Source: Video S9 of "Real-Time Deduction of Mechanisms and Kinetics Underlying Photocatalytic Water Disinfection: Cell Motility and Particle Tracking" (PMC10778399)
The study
The authors film Escherichia coli with light-activated titanium dioxide (TiO2) nanowires, track swimming, and compare it with colony counts to study how photocatalysis disinfects water.

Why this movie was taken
Nanowires and bacteria look alike in phase microscopy, so fluorescence was used to tell them apart. Cells are strain HCB1737 (a derivative of AW405) carrying an IPTG-inducible eYFP plasmid, shown in green. The nanowires, dried as a coating on the dish surface, are seen by their own luminescence, without added dye, and shown in red. Colours are assigned in the overlay. It is a single panel of one region, 30 frames, filmed on a Nikon Ti-E microscope. No clock or scale bar is printed; the paper's stills from the video are 6 s apart. UV-A exposure during this recording is not stated.

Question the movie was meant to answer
How do the bacteria and the nanowires interact over time?

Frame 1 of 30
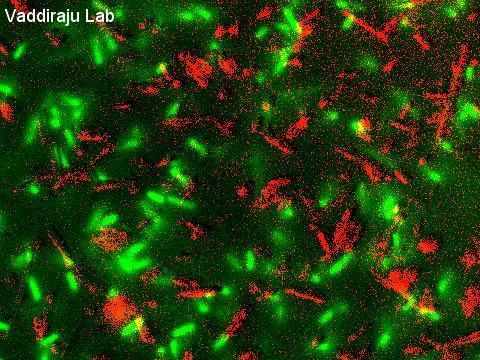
The system is a suspension of *E. coli* over a dish surface coated with TiO2 nanowires. Each cell is a rod a few micrometres long. In a healthy swimmer, ion-driven motors turn helical flagella, which bundle to push the cell forward in runs, and motor reversals cause tumbles. Cells near a surface often circle there or stick through flagella and outer-membrane contacts. TiO2 excited by UV-A generates reactive oxygen species, known to damage the envelope, and the shortest-lived act close to the oxide, so how near the cells come, and for how long, matters. The movie asks which cells touch the wires, stay or leave.

Here the bacteria are numerous and have retained cytoplasmic eYFP, which argues against widespread gross leakage but does not prove viability. Many rods are crisp, lying in the focal plane near the coating; hazier ones are probably above it or moving during the exposure. The nanowires form single straight strands and denser clumps, with cells scattered between them. Several cells overlap or abut wires, and a few group around a clump, but many lie free, so the coating has not gathered the whole population. Overlap in projection cannot establish adhesion, and one frame cannot separate swimmers from stuck cells; persistence at the same wire will be the test.

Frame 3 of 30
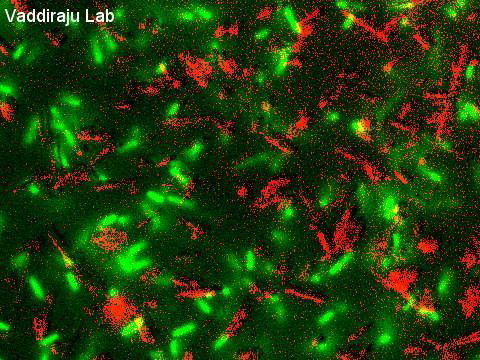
The population splits into cells held at the coating and cells still swimming above it. Most sharp rods keep both position and angle across all three frames, including many that overlap wires or surround clumps, which is more consistent with attachment than with chance overlap. Equally fixed rods lie clear of any visible wire, so the dish surface itself probably holds cells too. The nanowire layer repeats grain for grain in all three frames, so it is probably one still picture laid under the film; it maps the wires but cannot show them shifting or being dragged by cells.

Some held cells are anchored only loosely. One rod left of centre, away from the clumps, swings from one diagonal through near-upright to the other while staying in place. A flagellar motor turning a tethered cell could do this, but thermal wobble about one contact could too, and the sampling is too sparse to decide.

Blurred, elongated streaks change place every frame, as expected of out-of-focus swimmers. One hazy cell comes up beside a small wire, then is gone by the next frame, and a rod beside a wire clump near the top also disappears while its neighbour stays. Proximity therefore does not guarantee capture.

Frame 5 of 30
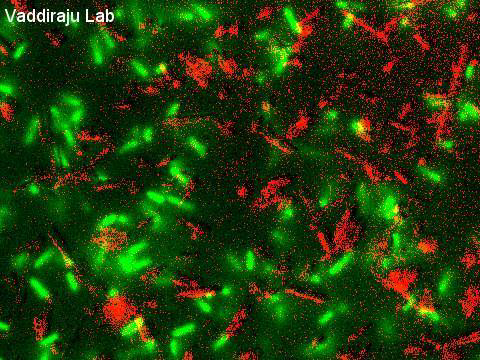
The cell layer near the coating is still exchanging with the swimmers above it, and several cells come down into focus. Beside the slender wire at lower left, a cell goes from a diffuse patch to a crisp rod. Another sharpens next to the small wire fragment at upper left, and one comes to overlap the branched wires at far right. These cells are probably slowing or settling near the surface, but one sharp frame cannot tell capture from a passing visit. A similar rod sharpens beside another cell, away from a clear wire, so the oxide need not be drawing them in.

Traffic also runs the other way: a bright cell near the lower right edge blurs and fades in place, consistent with rising away from the surface. Hazy cells change position around the left clump, while its crisp neighbours hold still. The loosely anchored rod swings back to the opposite diagonal, supporting a pivot at one contact without showing whether a motor drives it.

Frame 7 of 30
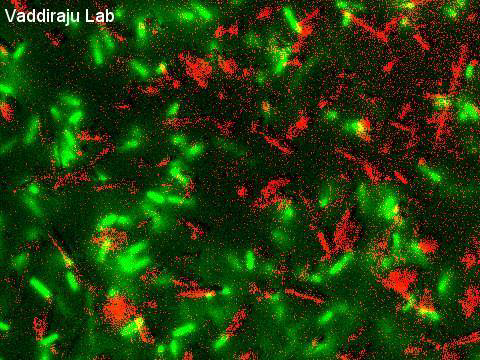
Exchange between swimmers and the coating continues, and it now separates brief visits from longer stays. The cell that sharpened beside the slender wire at lower left is only a trace in the next frame and then gone, as is the rod that sharpened away from any clear wire; both were probably passing visits, not the settling I suggested earlier. Another cell beside a horizontal wire near the lower centre fades and leaves too, so lying close to oxide does not commit a cell to staying.

Other contacts last longer. At the left clump, a hazy cell sharpens with one end overlapping the wires and stays there through the next frame, which suggests it has been held by that end, though two frames are short evidence. A rod also appears over a small wire near the top and remains.

The loosely anchored rod passes through upright to the other diagonal again, repeating the sequence of frames 1 to 3 in the same order after a blurred frame between. Random thermal wobble would not be expected to repeat an order, so this leans toward steady turning of a tethered cell by its flagellar motor, although two rounds are few.

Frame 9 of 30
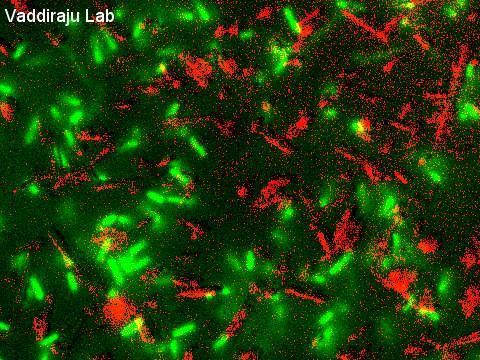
The settled layer is gaining and losing cells at once, and the cells' own bodies are part of what new arrivals meet. Between the two clumps at lower left, a rod comes into focus against the ends of two held rods and stays in place through the next frame. It may be attached to the dish, to neighbours or to hidden wire, so direct TiO2 binding is not shown.

Release or brief visits continue elsewhere. The cell I noted reaching the branched wires at far right fades and then disappears, another vanishes from the V-shaped wires at upper right, and the rod that had sharpened beside the small fragment at upper left is gone too, while many rods around the left clump stay fixed. Contact with oxide thus has very different durations.

The loosely anchored rod blurs and returns to its first diagonal, completing a second round with the same four steps in the same order, its centre shifting in step each time. That regularity favours a motor-driven tethered cell, which would mean a powered motor, though its true speed and direction cannot be read at this sampling. A lower-left rod becomes steeper without any such cycle. Long faint streaks near the upper right are probably swimmers crossing during the exposure, suggesting that part of the population remains motile.

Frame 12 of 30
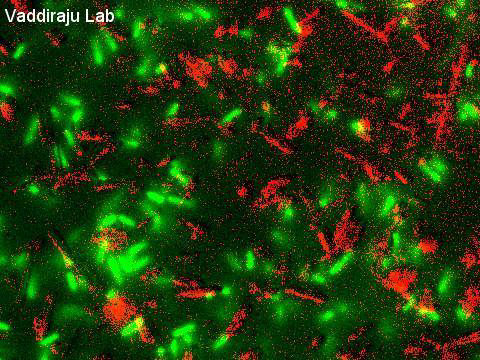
The cells keep exchanging between water and surface, and several arrivals now outlast a single frame. Near the lower right edge, a cell is hazy at frame 10, then bright against the wire clump and still there at frame 12. Left of centre, a rod approaches a small wire fragment and stays sharp beside it for two frames. Both fit capture at or near oxide, though such short stays could still end. At upper left, beside the fragment that lost a rod earlier, another rod comes in at frame 12 with a different tilt, so the same place can receive a second cell.

The crisp diagonal rod near the second arrival, probably the loosely anchored cell, is gone from its place by frame 10. If so, its tether was reversible, and it may itself be the cell now at the fragment, but the jump between frames leaves identity uncertain. The steepening rod at lower left reaches upright by frame 10 with its upper end almost unmoved, so it probably pivots there.

Cells also come to lie beside other cells: a second rod now parallels one at far right, and another joins a held rod at the bottom. Meanwhile a cell at lower right fades away, while the rods around the left clump stay fixed.

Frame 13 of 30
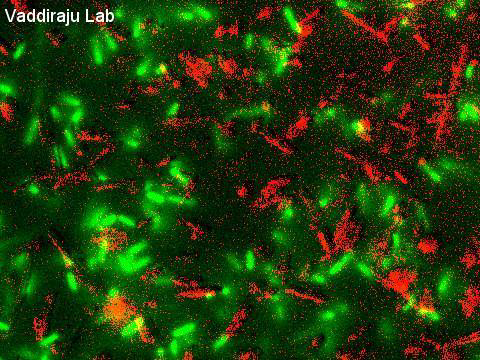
Several of the contacts I read as possible captures now end, so holding at or near the wires looks easily reversible for these cells. The cell beside the wire clump near the lower right edge is gone, and the second rod at far right has left its neighbour, with only haze nearby; both are better called visits of a few frames. Left of centre, the sharp diagonal rod gives way to a long faint streak reaching a small wire fragment, probably a cell moving during the exposure, though whether it is the same one is unclear.

The left clump also exchanges cells. One member of the fan below it disappears while its two neighbours hold, and in the same frame a rod appears on the clump's lower-left flank, so the lost cell may only have shifted its hold. A hazy cell also appears against the held rods above. This fits a longer-held core with looser cells around it, probably gripping by fewer contacts.

New cells keep arriving: a rod comes into focus between a held rod and the lower right clump. Near the top centre, a rod that had lain flat stands upright close to the same place, probably one loosely held cell pivoting, with a hazy newcomer beside it. Haze now overlies the lower-left clump, probably a cell above it, which does not show binding.

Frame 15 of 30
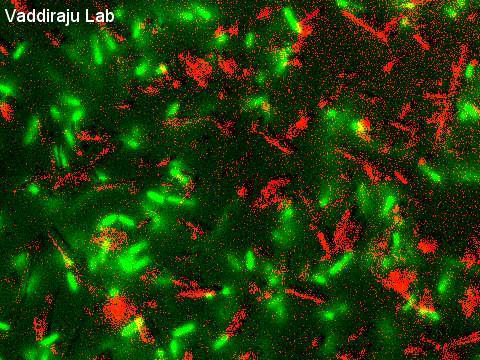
The surface keeps its long-held cells while looser ones turn over within a frame or two. At the left clump, the hazy cell against the upper pair of rods fades and is gone by frame 15, yet that pair and the two-rod fan below stay fixed. The newcomer between the held rod and the lower right clump has left by frame 14, and the one near the top goes too, so both were visits. The haze over the lower-left clump also clears at once while the cells beside it remain, supporting a cell passing above rather than binding.

New encounters replace these. A cell comes into focus over small wires near the top at frame 15, and beside the fragment left of centre the streak gives way to haze and then a more compact cell, perhaps one slowing there. Faint streaks still cross the field, so some cells probably remain motile. Nearness alone does not set residence time; firmer or multiple contacts probably do.

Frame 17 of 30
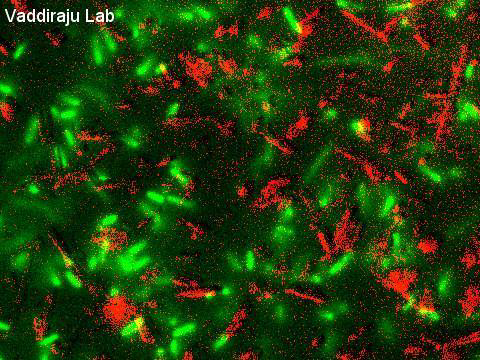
Even long-held cells can come off the surface. One of the upper pair of rods at the left clump, in place for many frames, thins and fades at frame 16 and is gone by frame 17, while its partner and the two-rod fan below stay. This corrects my reading of that pair as part of a longer-held core: the contact lasted, but was reversible. Its last attachment probably gave way, though whether the motor pulled it free or it drifted off cannot be seen. The pivoting rod at lower left, which had dimmed over the last few frames, is also gone by frame 16.

At the slender wire at lower left, the rod by the tip tilts step by step, so it is probably held at one end. A hazy cell appears beside it at frame 16 and is sharper by frame 17, a fresh arrival that could still be a visit. In the upper-left cluster, one rod turns from steep to flat between the two frames without leaving. The cell over the small wires near the top has already left, and another beside a fragment above centre dissolves into haze. A long curved streak at upper right suggests swimming continues.

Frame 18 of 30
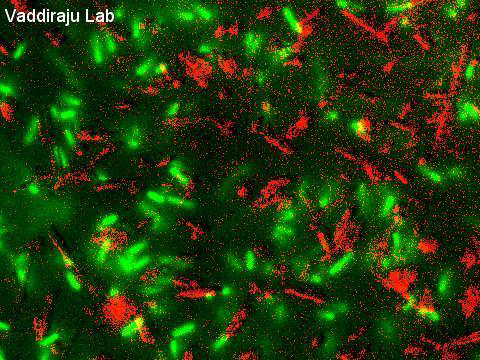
The cells at the coating keep trading places, with some held contacts ending while others persist. The newcomer beside the slender wire at lower left is gone within one frame, so it was a visit, while the rod at that wire's tip stays. At the left clump, a rod on its lower-left flank also leaves, but its neighbour over the wires and the V of rods alongside remain. Cells sharing one patch of oxide therefore part from it independently, which probably reflects differences in how each cell grips rather than one release event for the group.

New cells approach both with and without visible wire. At the far left, a hazy cell becomes a longer shape with one sharp end, perhaps a tilted cell touching down by a pole, and two hazy cells lie among small wires to the right of the lower-left clump. The body near the top centre is only diffuse now; since it lies where the compact pivoting rod stood at frame 15, it is more likely that loosely held cell rocking out of focus than a new one. The curved streak at upper right and another near the centre vanish while a new one appears left of centre, as expected if swimming persists.

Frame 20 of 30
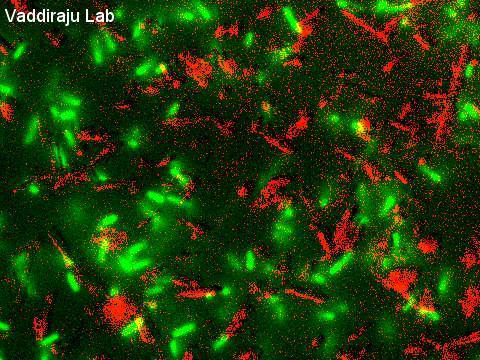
The settled layer is now mostly steady, with exchange limited to looser cells. The rods around the left clump hold place and angle, and the rod at the tip of the slender wire is swinging back from its earlier tilt. The diffuse cell near the top centre narrows again into a compact upright rod at the same place, as expected if one loosely held cell rocks in and out of focus rather than a fresh cell settling. A hazy cell beside the held rod at right leaves by frame 20 while that rod stays, again showing that neighbours part independently.

New cells come close to oxide too. Of the two hazy cells by the lower-left clump, one becomes a crisp rod by frame 19 and the other a compact body over a small wire; both are still there at frame 20. Another appears left of the fan-shaped wires at lower right, and one more extends the group over the V-shaped wires at upper right. At the far left, the cell I suggested was touching down by a pole changes slant each frame, consistent with a pivot, though a second overlapping cell could look the same. Faint streaks in new places suggest some cells still swim, so no population-wide loss of motility is evident.

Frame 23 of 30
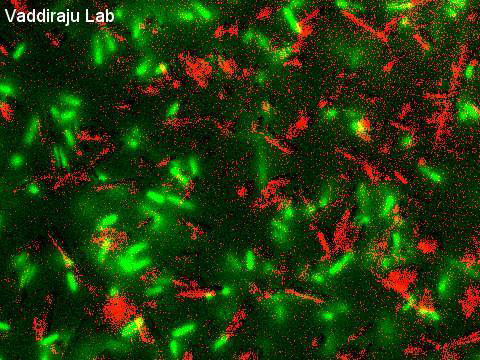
The cells keep exchanging, with a fresh wave of arrivals over a mostly fixed layer. Left of centre, haze beside a held cell at a small wire fragment sharpens by frame 23 into a rod, as if a cell came down next to one already there. At right, a compact cell comes into focus over small wires at frame 22 and remains, so capture is possible but unproven. Another appears at far left away from clear wire.

Earlier arrivals diverge: the rod that sharpened by the lower-left clump stays, while the compact cell beside it over a small wire leaves, as does the extra cell over the V-shaped wires. The loosely held rod near the top centre keeps its place but tilts at frame 23, and a second, hazier cell now lies beside it. At the far left, two adjacent bodies can now be told apart: one fixed, and the newcomer beside it, which has stopped swinging and holds one slant over frames 22 and 23. Part of the earlier slanting may have been overlap, but the newcomer's own turning still fits a loose hold.

Near the centre, faint streaks take a different path in frames 20, 22 and 23, probably swimmers passing above the wires without stopping.

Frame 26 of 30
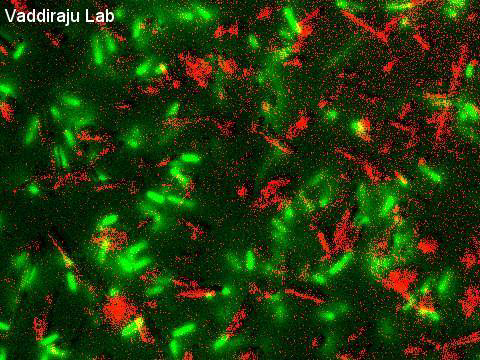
The held layer persists while its looser contacts keep turning over. Left of centre, the cell beside the held rod at a small wire fragment stays near-upright through frame 24, blurs into a tilted shape to one side at frame 25, and at frame 26 a crisp rod lies almost crosswise. The crosswise rod has its middle where the upright one had its upper end, so they share no end. One cell may have let go and gripped again, or a second may have replaced it; the frames do not decide.

The compact cell over the small wires at right is gone by frame 24, and the one at far left fades away by frame 25, making both visits rather than captures. The hazy companion near the top centre leaves too, while the loosely held rod stays and now leans the other way. One member of the rod cluster at upper left also departs.

New cells overlap the branched wires at far right and a small fragment near the bottom left for two frames, short evidence of holding. The branched wires had hosted a short visit near the start, so that place is receiving a cell again. A faint curved trace right of centre fits a swimmer turning during the exposure, so some motility probably persists.

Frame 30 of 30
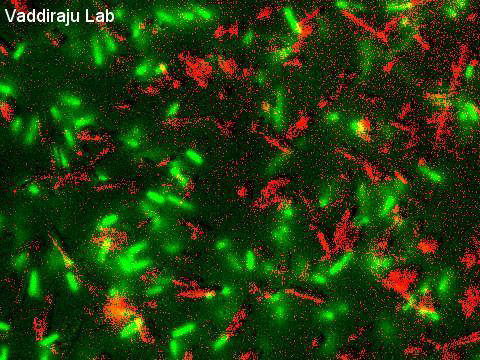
The population ends as it began, with a persistent surface layer, reversible contacts and some cells probably still swimming. Left of centre, the rod at the small fragment keeps its place but turns steadily the same way, about 30 degrees since frame 26, with one end moving roughly twice as far as the other; it is probably held off-centre. At lower left, the slanted hazy newcomer swings upright about its nearly fixed upper end, becoming crisp by frame 28 and staying, probably tilting down onto the dish without a clear wire beneath it. In the upper-left cluster, a rod takes a new place at frame 27 and remains.

Oxide contacts remain mixed. A cell lying along a short wire at right and the one at the bottom-left fragment are both gone by frame 28, so the second was a visit of about three frames. Over the lower-left clump, eYFP haze appears at frame 28 and persists, unlike the earlier brief haze; a cell may be lingering there, though adhesion is unproven. Faint streaks pass two held cells right of centre, and neither comes loose.

Overall, nanowires host both lasting and brief contacts, but cells also hold elsewhere, so selective capture by TiO2 is not shown. With UV-A exposure unstated, neither staying nor leaving can be read as a sign of killing.

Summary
*E. coli* near the TiO2 coating forms two exchanging populations: cells held at the surface and cells moving above it. Contacts probably form through flagella or the outer membrane, and their number and strength probably set how long a cell stays. Only frame numbers give time here. About four in five of the bright bodies in frame 1 still mark the same place in every frame, against about one in five random spots. Most newly brightened spots fade by the next frame, partly because swimmers and pivoting cells count among them. A few arrivals stay to the end: a rod at the left clump (from frame 5), one over a small wire near the top (from frame 6) and one by the lower-left clump (from frame 19). Long contacts can also end: one of the upper pair at the left clump goes by frame 17. One rod turned through the same steps twice (frames 1–9), probably motor-driven. Faint streaks and the moving signal between held cells do not decline, so some cells probably still swim. Held cells keep their eYFP brightness, with no evident widespread leakage.

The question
The movie answers this partly. Bacteria meet the nanowires in three ways: lasting overlap (the rod at the left clump, frames 5–30), reversible contact (pair member lost at frames 16–17; branched wires at far right, frames 5–7 and again from 25), and passing above without stopping (frames 20–23). Bright cells lie on or beside wires about as often as chance predicts (about 16% against 18%), and there is no clear build-up, so preferential binding to TiO2 is not shown. The nanowire layer repeats unchanged, grain for grain, so it is probably one still picture: the movie cannot say whether wires move or attach to cells. Overlap in projection cannot prove adhesion, and sparse sampling cannot follow every identity. With UV-A unstated and no viability marker, contact cannot be connected to killing. In other work, TiO2 nanowire films harmed *E. coli* even in the dark (PMC6757029), while for one C70–TiO2 hybrid direct contact was not indispensable (PMC4861983).

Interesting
1. Places are refilled. A pivoting rod at lower left is gone by frame 16; a newcomer seen beside that spot from frame 18 swings between slants, then turns upright almost in its place by frame 28. At upper left, one rod leaves a wire fragment by frame 9 and another, differently tilted, arrives at frame 12 and stays. Some spots may be stickier, or cells may simply be dense. Moderately sure of the replacement, unsure of its cause; compare refilling with random spots, using single-cell colour tags.

2. Rods swing in different ways. One left of centre repeated diagonal, upright, other diagonal, blur, in that order twice, which favours steady turning by a flagellar motor; the lower-left rod wobbled irregularly, which thermal motion could explain. Motor-driven turning is fairly likely for the first, but its speed and direction are hidden by the sampling: tethered *E. coli* turned at about 4 Hz in one study with a chimeric motor (PMC6079164). High-speed filming of wild-type, motor-dead (*motA*) and flagellum-less (*fliC*) cells would decide.

3. Neighbours on one clump leave independently, and stays range from one frame to the whole movie. Cells may differ in grip, so oxidant dose could differ between cells. Moderately sure of the spread, unsure of its cause; measure residence times on wires and bare dish, using adhesin mutants and a viability dye under known UV-A.

